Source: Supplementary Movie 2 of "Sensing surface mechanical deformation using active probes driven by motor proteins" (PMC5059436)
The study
The authors let microtubules glide on kinesin motors attached to a soft, stretchable silicone sheet (PDMS), deform the sheet in a motorised stretch chamber, and ask whether the microtubules can act as moving probes of surface deformation. This is a cell-free assay with purified proteins: porcine brain tubulin and human kinesin-1 (first 560 amino acids) fused to GFP and held on the sheet by anti-GFP antibodies, with ATP, under humid nitrogen.

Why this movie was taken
It is part of the tests of how elongating or compressing the sheet affects the direction of microtubule movement. Recording began just after the sheet had been elongated to 130% strain along one axis (horizontal x in the paper's figures; not marked in this movie). Single panel, greyscale epifluorescence; the filaments are paclitaxel-stabilised, rhodamine-labelled microtubules. Scale bar 20 µm. No clock is printed, and the frame interval is not stated. Other bright or round objects are not identified by the paper.

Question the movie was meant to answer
How are the gliding microtubules oriented after the sheet has been stretched, and does their orientation change over time?

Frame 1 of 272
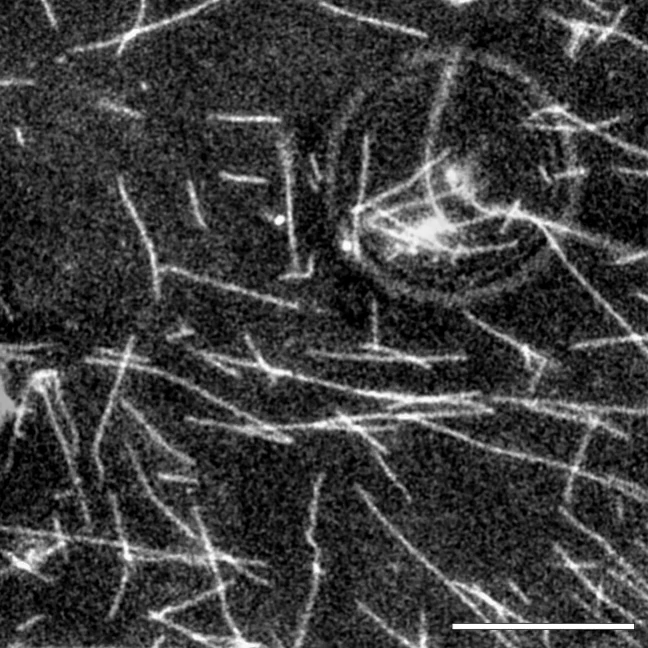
The system is a gliding assay reduced to purified parts: kinesin-1 motors, tethered through their GFP tags to a stretchable silicone sheet, hold and propel stabilised microtubules. Each motor burns ATP to step toward a microtubule's plus end. Because the motor is anchored, the filament slides instead, minus end first. The free leading tip fluctuates until the next kinesin catches it, so tip capture sets the path and the body follows. Only the rhodamine-labelled microtubules are visible here; the motors must be inferred.

Stretching displaces the anchors under filaments that are themselves stiff, so it could rotate, bend or break them. The test is whether the microtubules share a preferred axis, and whether they keep it as they glide.

Just after elongation, headings are spread but not evenly. About 53% of the visible filament length lies within 30° of the field's horizontal, against a third if headings were random; about 25% lies within 30° of vertical. Several long microtubules, some over 20 µm, overlap in this shallow array through the middle. If horizontal is the stretch axis, anchors carrying filaments toward it would give this bias, but without a pre-stretch view, earlier alignment, for example by loading flow, is possible. Some steep filaments bend or kink, perhaps because the sheet narrows across the stretch, though gliding also bends filaments. Several microtubules converge on an unidentified bright object inside a diffuse ring, where they may be snagged. One frame cannot show which filaments are moving, or in which direction.

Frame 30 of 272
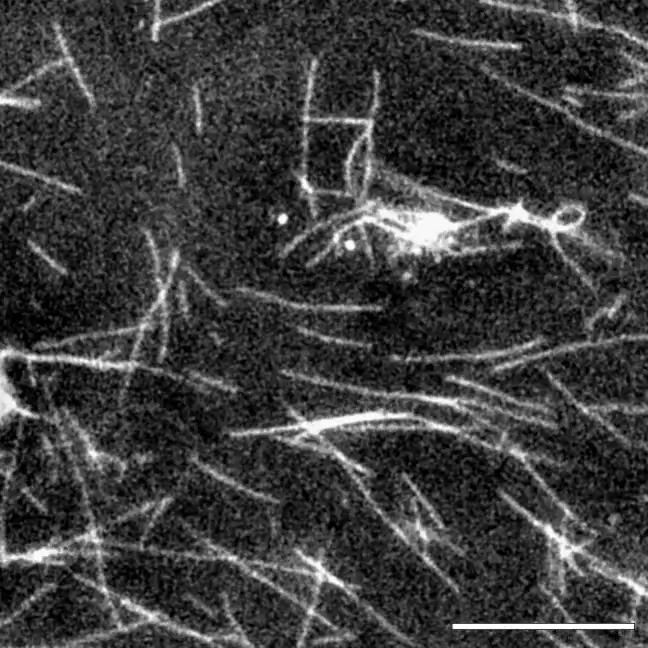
The anchored kinesins are actively working: microtubules slide lengthwise while two bright spots on the sheet stay put, so this is motor transport rather than drift. One short, roughly horizontal microtubule advances steadily by about 10 µm, holding its heading even as it crosses a steep filament that is itself gliding lengthwise. A bent microtubule further down slides through its bend, which stays in place until the tail has passed, supporting path-following behind the tip.

Where filaments are snagged, the same force turns to buckling. Beside the bright cluster, a microtubule arches, folds and ends as a loop about 3 µm across, probably because its front is held while motors behind keep pushing. The cluster outlasts the diffuse ring, so the ring was more likely a passing out-of-focus object than part of the snag.

Steep, oblique and near-horizontal filaments still coexist, but the shallow preference persists, with about 55% of filament length within 30° of the field's horizontal. Gliding by about 10 µm has neither sharpened nor erased it.

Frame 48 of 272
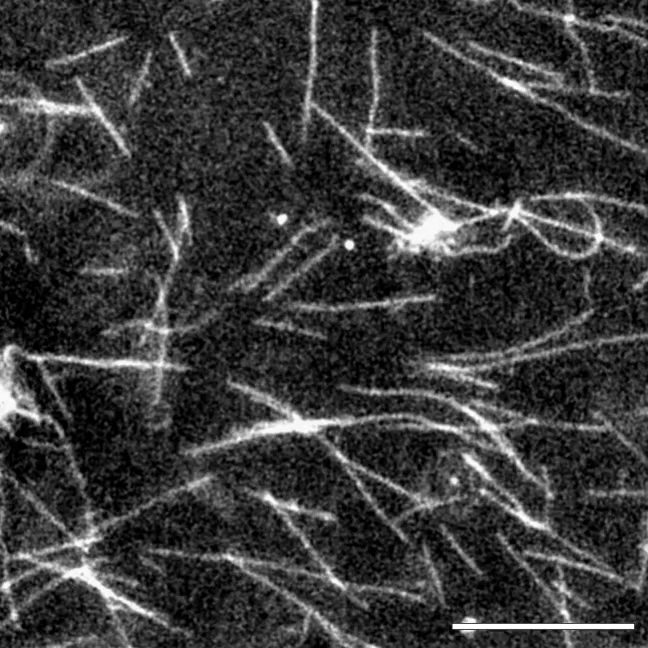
Anchored kinesins are still driving each microtubule according to its own polarity: of two neighbouring, nearly parallel filaments below the bright cluster, one slides about 6 µm one way and the other about 5 µm the opposite way. Because kinesin-1 reads the built-in direction of the tubulin lattice, stretch could at most bias the axis of travel, not give all filaments one direction.

The cluster is a leaky trap. Two curved microtubules slide out of it and straighten once clear. Another, sharply bent as it enters, appears to straighten abruptly late in the interval, probably because motors holding the bend let go and stored elastic energy was released. The buckled loop was not an endpoint: it widens from about 3 to 8 µm, probably through elastic relaxation, extra length fed in by motors, or both.

Above the cluster, steep filaments keep their headings as they glide. Across the field the shallow preference is unchanged, at about 54% of filament length within 30° of horizontal. Filaments are so far mostly carrying the headings they already had.

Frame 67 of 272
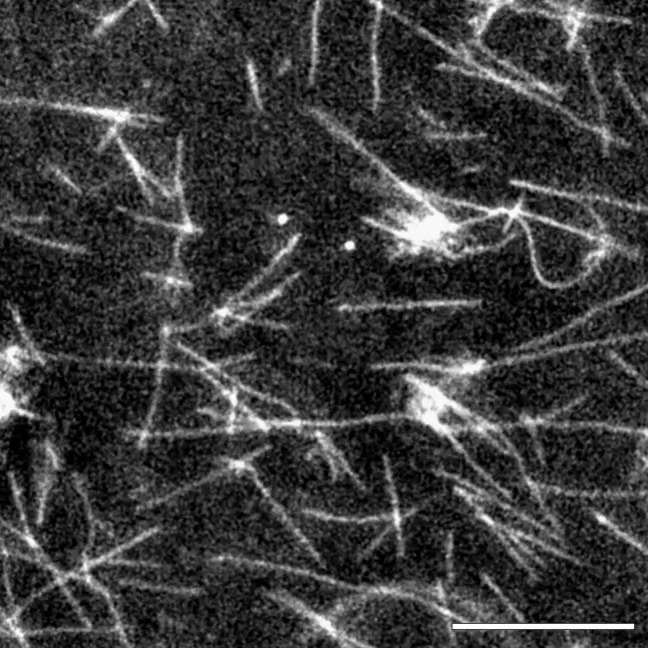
The anchored kinesins keep each microtubule on its own polarity-set course. Below the old cluster, two short near-horizontal filaments slide in opposite directions, about 5 and 4 µm. Above it, two nearly vertical ones slide lengthwise by about 3 and 6 µm without turning, so any steering by the stretched sheet has not redirected these filaments so far.

Elsewhere the network is being disturbed. The buckled loop opens further into a deep U, its bottom sagging another 3 to 4 µm, consistent with stored bending energy relaxing while its ends stay held. Late in the interval, a second bright clump appears abruptly where several gliding filaments cross. Hazy, out-of-focus material nearby just beforehand suggests that an aggregate settled from solution, though filaments piling up may contribute. Close by, a steep microtubule appears as an oblique one vanishes: either it pivoted on a few motors or a new filament landed. Neither is gradual reorientation. Shallow headings still lead, at nearly half of the filament length against about a quarter near-vertical.

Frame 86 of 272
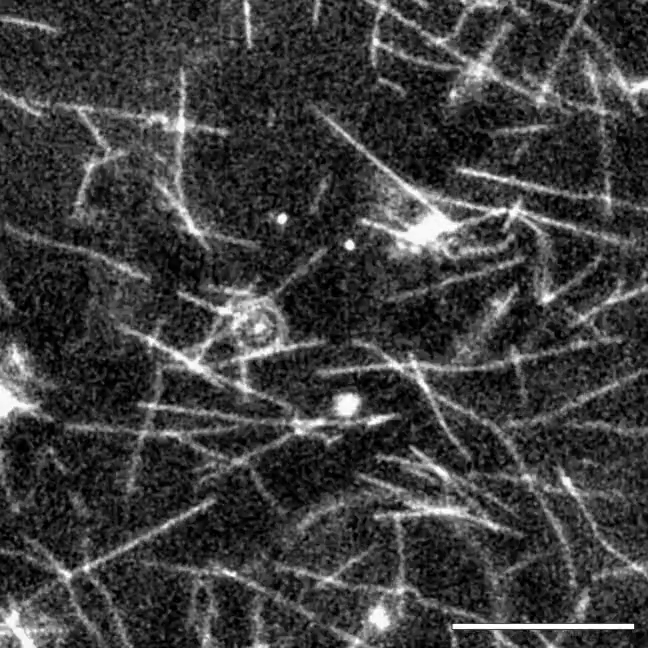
The kinesins keep each microtubule on its existing course. At upper left, a steep filament advances about 7 µm, crossing a near-horizontal one without turning; below the clump site, another steep filament slides about 7 µm the opposite way. The clearest turn runs against alignment: a filament under the old cluster tilts early from near-horizontal to about 14°, then glides on about 4 µm at that angle. It probably pivoted on few motors before new ones fixed its heading.

The second clump is gone from its crossing, and a bright round object appears about 8 µm away, changing focus. If it is the same body, it detached, supporting a loosely held aggregate rather than piled filaments.

The U-shaped microtubule folds into a sharp V and its far arm loses its connection. This corrects my relaxation reading: the bend became concentrated, perhaps through lattice damage or breakage. Shallow headings still predominate, with about 57% of filament length within 30° of horizontal and under 20% near-vertical, so single turns have not undone the shared bias.

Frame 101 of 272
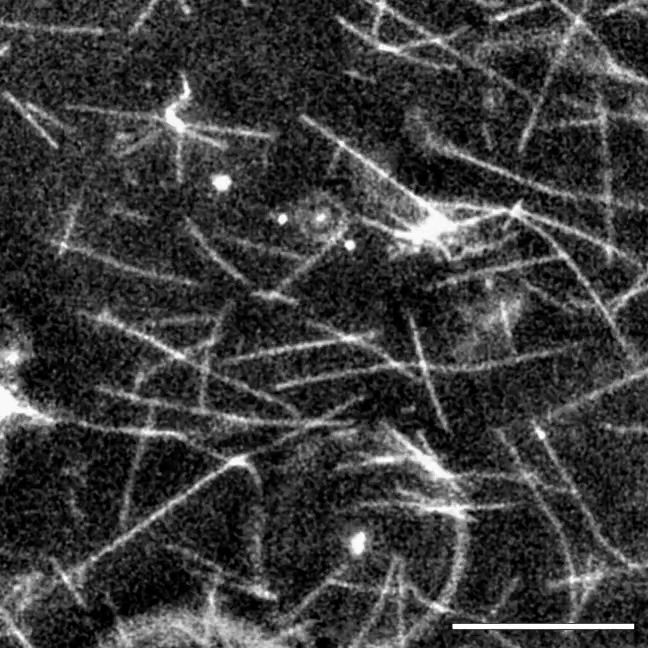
At some crossings the kinesins' steady push is being blocked, and at others bent microtubules are being released. At upper left, a crossing that filaments had been passing freely becomes a bright knot with several arms. The steep filament kinks just above it, as expected if motors behind keep pushing against a held point. Below it, an oblique piece slides on about 7 µm, leaving a gap of roughly 4 µm: either the steep filament broke, or two overlapping ones separated. Debris probably seeded the knot, but entanglement alone could also do it.

Beside the old cluster, the V disappears late and abruptly, replaced by a long, gently curved filament. If this is the same microtubule, the fold was elastic and my suggestion of breakage was wrong.

Mid-field, a steep filament glides about 4 µm and swings late from about 60° to 72° from horizontal, away from the field's horizontal; its leading tip was probably caught by motors on a new heading. That turn runs against the prevailing axis: across the field, over half of the filament length still lies within 30° of horizontal.

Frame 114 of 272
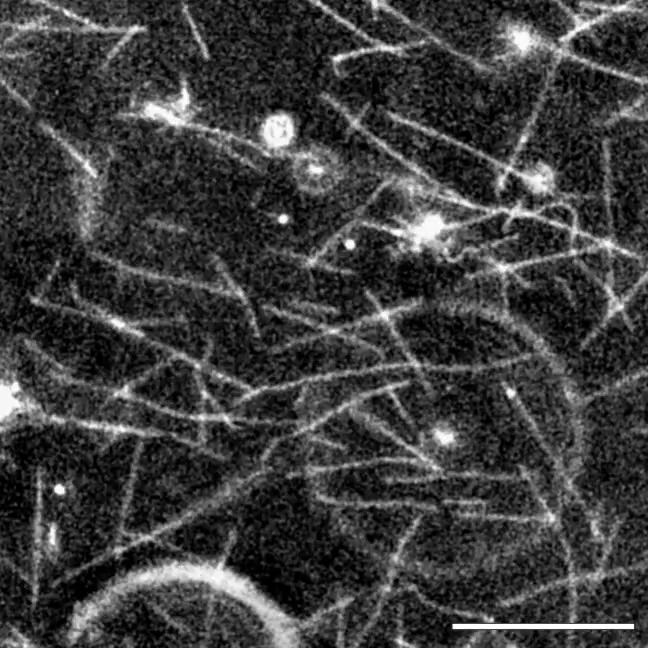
The kinesins keep filaments moving through their crossings, but local contacts can redirect them. Mid-field, the steep microtubule I described turning to 72° swings back early to about 60°, so that turn did not set a lasting heading as I had suggested. Over the same period, a near-horizontal neighbour tilts from about 10° to 18°. Their tips meet, then pass each other late in the interval. The two turns have opposite effects on alignment with the field's horizontal, which argues for local tip capture or contact rather than a shared pull from the stretched sheet.

The old cluster probably releases another microtubule: the long oblique one, which had ended in the cluster, late on runs past its upper edge. Beside the cluster, a shorter filament develops a tight hook and ripples, probably because its end is pinned while motors push the rest. At upper left, the knot loses several arms but its kinked arm remains, so that trap leaks too. Across the field, shallow headings keep their lead, at just over half of the filament length.

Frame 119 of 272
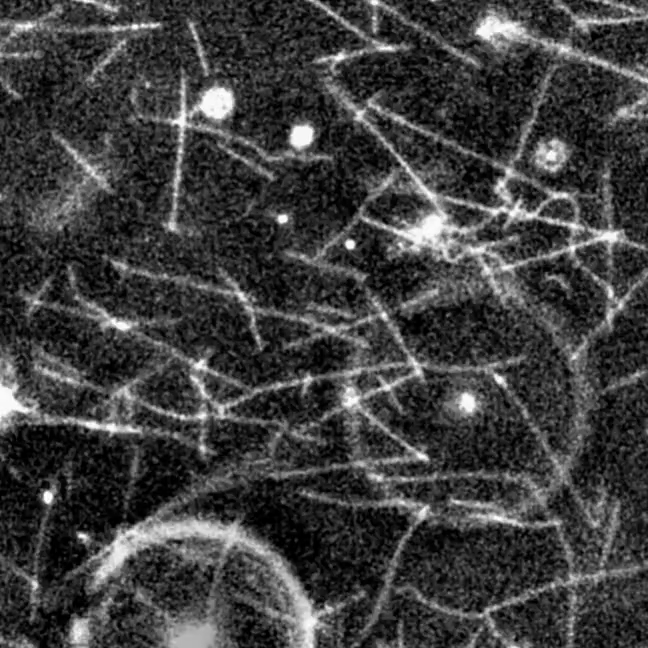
The kinesin-driven network clears its upper-left trap: within this short interval the bright knot disappears, and a straight, nearly vertical microtubule about 17 µm long now runs through the crossing, over a gently curved filament. Before, only a kinked arm of about 4 µm stood above the knot. Most likely the steep filament had been held bent or partly off the surface, then sprang straight and was recaptured by motors when the hold failed. A filament landing from solution could look similar. If it is the same microtubule, my suggestion that it broke is weakened. A bright round body now sits about 4 µm from the crossing; it may be the debris that held the knot, or an unrelated drifting particle.

Elsewhere, filaments on very different headings slide a similar 1.5 to 2 µm, including two oblique mid-field neighbours going opposite ways. That fits motors stepping at a common rate regardless of direction. The released filament stands steep, across the shallow headings that still make up about half of the filament length.

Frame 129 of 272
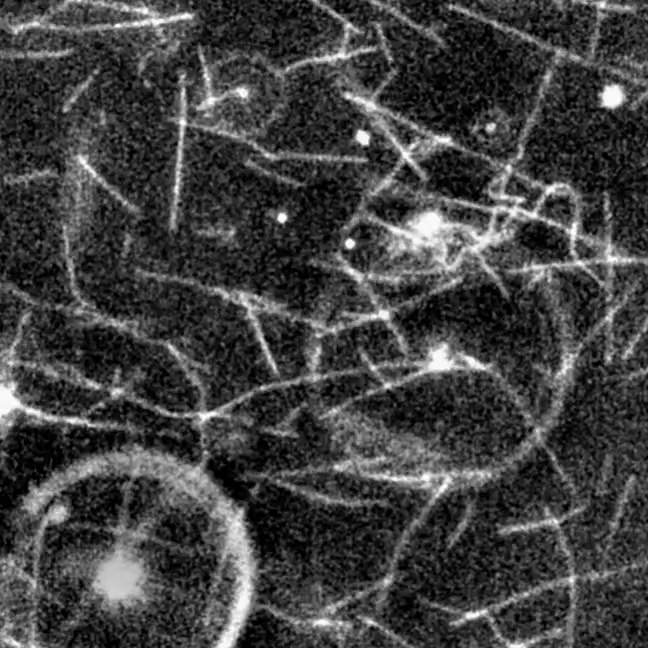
The kinesins' attachment, not just their thrust, now separates the filaments. Those well held by motors glide about 3.5 to 4.5 µm on very different headings, roughly twice the distance in the previous, half-as-long interval, so the motors still work at a steady pace.

The steep filament at the cleared upper-left crossing does not advance. Its upper end stays put while its lower end swings about 3 µm sideways and back, a turn of roughly 9°. That looks like thermal pivoting about one hold near the crossing, so I was probably wrong that motors had recaptured it along its length.

Mid-field, the lower oblique arm of a zigzag keeps its shape at first, then disappears late as diffuse haze appears nearby. Probably it came off its motors and left the focal plane, perhaps still tethered; an unrelated passing object could also make the haze.

Shallow headings still predominate, at about half of the filament length, but loosely held filaments like these can swing off any heading the sheet gave them and are poor reporters of stretch.

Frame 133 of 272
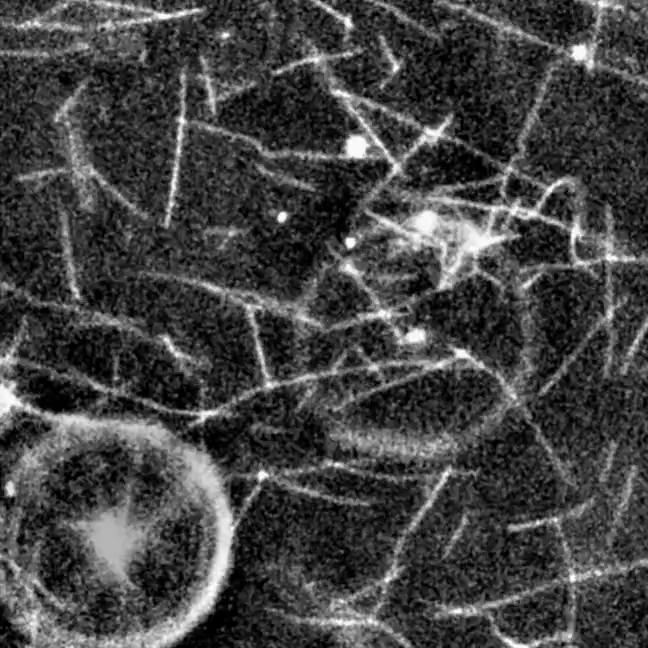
Two kinds of movement separate clearly here: kinesin-driven gliding on the sheet, and drift in the fluid above it. Several bright bodies and two large, defocused curved structures shift about 3 to 6 µm, broadly in the same direction, while two spots on the sheet stay put. Fluid flow probably carries them, which supports the view that many of these objects are floating or loosely held rather than part of the motor layer.

The anchored motors meanwhile keep their pace: well-held filaments advance roughly 1 to 2 µm, with two near-horizontal ones going opposite ways. One steep mid-field microtubule glides until its tip meets a long, curved filament, turning about 8° away from the field's horizontal, probably by local tip capture.

Above the large ring, a bent microtubule loses its sharp descending arm, leaving a short, blurred end. The arm probably slipped off its motors and lifted out of focus, though breakage is possible. The shallow preference now looks weaker, with about 47% of filament length near-horizontal and 33% near-vertical, although the rings hide part of the field.

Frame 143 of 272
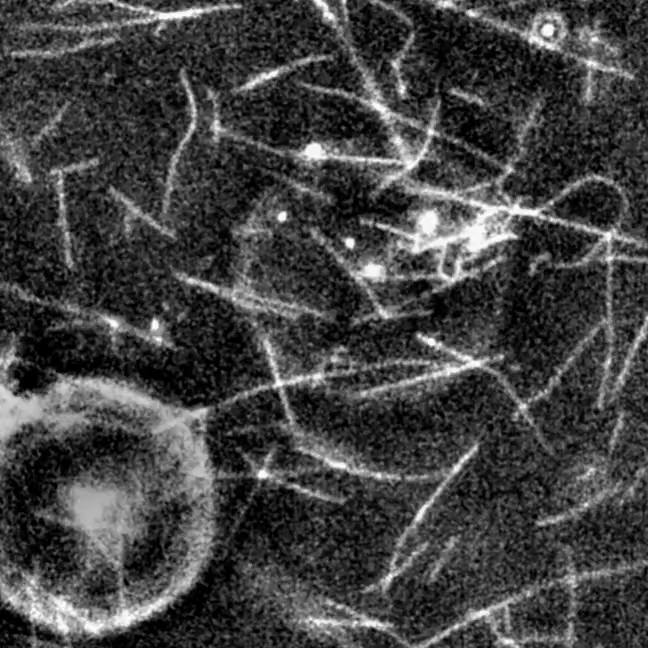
The kinesins keep well-held filaments gliding about 3 to 4.5 µm, as in the last interval of this length, but filaments held unevenly bend. The steep upper-left microtubule stays straight at first, then late bows into a shallow S: its upper end barely moves while its lower end comes about 1.5 µm closer. Motors probably regained its lower part and pushed it toward a held point, though fluid drag could also bend it.

Beside the old cluster, the hook opens from about 4 to 8 µm wide, a smooth arch that fits stored bending energy relaxing as its hold shifts.

Mid-field, the steep filament glides straight across the long curved one and returns to about 72°, so its last turn was no lasting redirection.

The long filament beside the ring vanishes late as the ring drifts over part of its path; it probably detached, although glare may hide some of it. Lower down, two parallel oblique filaments slide opposite ways. Near-horizontal headings keep only a modest lead, about 46% of filament length against 31% near-vertical.

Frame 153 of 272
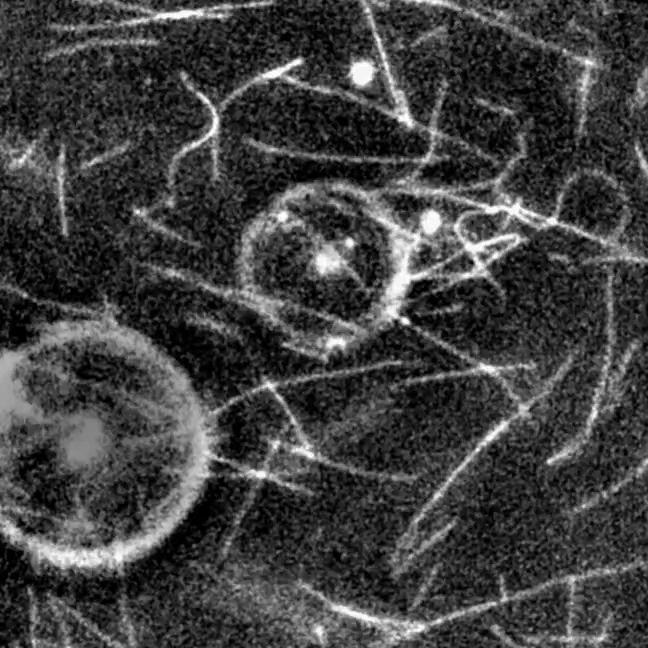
The kinesins keep pushing, and at upper left that push is winning over filament stiffness. The shallow S deepens steadily into a strong bend: the upper end stays put while the middle bulges about 2.5 µm sideways, as expected if motors feed filament toward a held point. Beside it, a near-vertical microtubule and an oblique one still glide about 4.5 and 3.5 µm, so the block is local. All three now meet at the bend, which could seed another knot.

At the old cluster, the bright clump gives way late to open, hairpin-like filaments, probably because debris left and bound microtubules spread. The sharp ring beside it is probably a separate floating body nearing focus, since a fainter arc preceded it.

The mid-field filament turns late from about 72° to 58° where its tip meets a curved neighbour, another local deflection. On the right, two oblique filaments gliding toward each other come into line and now look like one long microtubule. All headings are represented, with near-horizontal ones still holding a modest lead at about 46% of filament length.

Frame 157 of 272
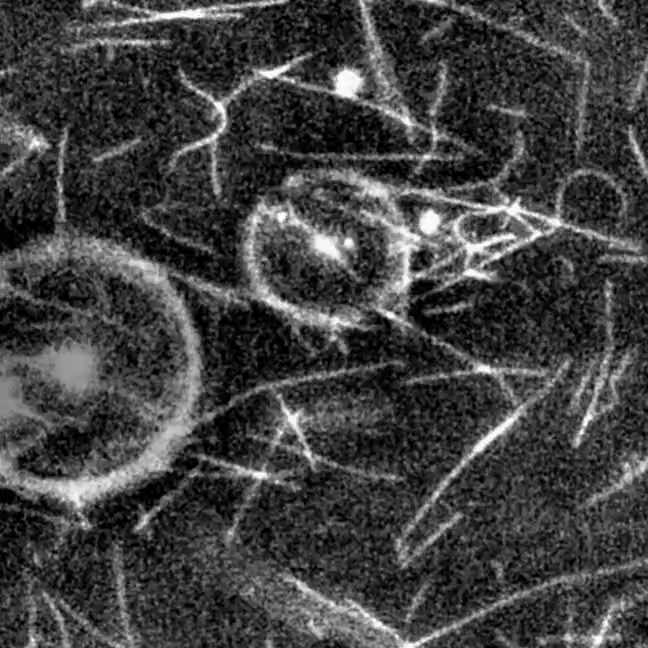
The kinesins now slide two oppositely oriented microtubules over each other. The long oblique line on the right shortens by about 3 µm while its middle brightens, as expected if two filaments, each advancing about 1.5 to 2 µm, increasingly overlap. That supports two microtubules sharing a line rather than joined end to end. Mid-field, two steep neighbours also glide opposite ways, each by about 1.5 to 2 µm.

At the upper-left bend, the bulge grows by less than 1 µm although the lower visible end retreats by about 3 to 4 µm. Motor feeding alone seems too slow; part of the tail probably lifted out of focus or broke away.

On the right, a steep microtubule's curved lower end straightens, swinging away from the field's horizontal, probably after losing its hold on some motors.

The large ring moves about 9 µm, much farther than gliding filaments, so it is not motor-driven. A filament emerges where it had been, probably hidden by glare. The shallow preference is slight outside the rings, about 43% of filament length near-horizontal against 32% near-vertical.

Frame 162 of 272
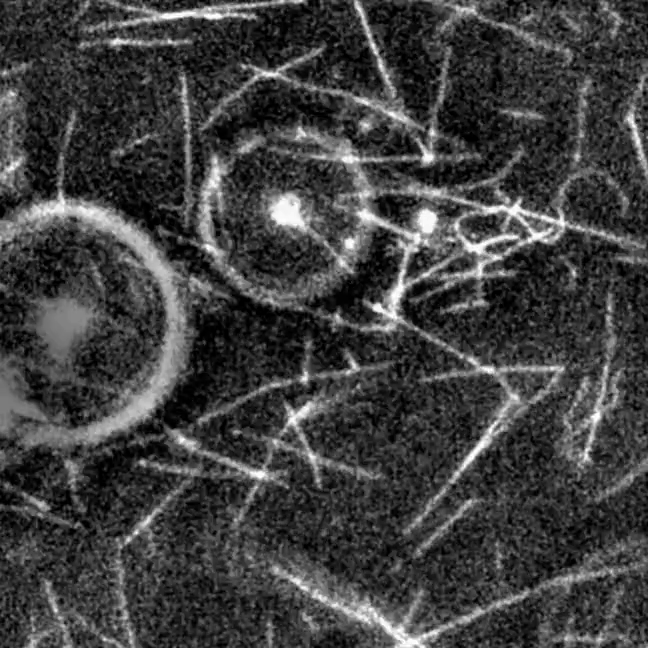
The upper-left kinesins lose their contest with filament stiffness: the sharp bend is gone, and a nearly straight, steep microtubule about 17 µm long stands there, its upper end almost where the bent filament's had been. That length matches the straight filament seen before it buckled. Most likely the hold on its middle or lower part failed and bending energy sprang it straight, so tail lift-off now looks more likely than the breakage I allowed for. The near-vertical neighbour is no longer seen separately, however, and may form part of this line.

On the right, the two opposed microtubules slide further over each other: their combined line shortens by another 3 to 4 µm and the bright overlap lengthens, strengthening the two-filament reading.

Both rings shift about 5 to 6 µm the same way, consistent with drift in the fluid, while well-held filaments glide about 1.5 to 2 µm. A zigzag beside the smaller ring may simply have been uncovered. About half of the filament length is near-horizontal, so the shallow preference persists in this small field.

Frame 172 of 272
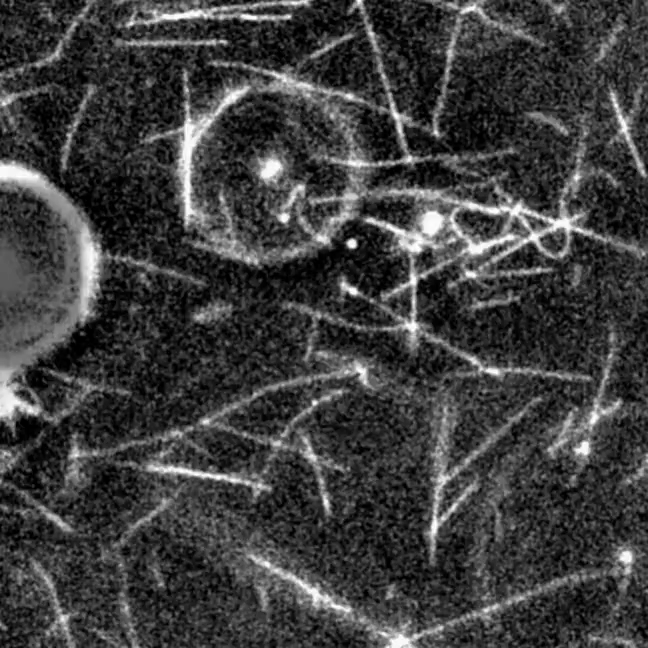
The kinesins keep well-held filaments at their usual pace, about 3 to 4.5 µm, but uneven holds still produce swings and buckles. On the right, the sliding pair separates: one microtubule glides on about 4 µm along its oblique course, while a partner at the same place swings steadily from about 52° to 85° from horizontal. Its blurred upper end suggests it lost motors there and pivoted about a lower hold, though a replacement filament is possible.

Beside the old cluster, a steep microtubule turns early by about 18° to near-vertical, then holds that heading. Both turns lead away from the field's horizontal.

At a crossing nearby, a slight bend steadily becomes a loop, bulging about 2.5 µm, while the hooked arch above fades. Probably motors feed filament past a held point.

The large ring moves about 10 µm, mostly early, and the smaller about 5 µm, so the two bodies drift separately in the fluid. Near-horizontal headings still lead, at about half of the filament length, so these outward swings are individual events against the prevailing axis.

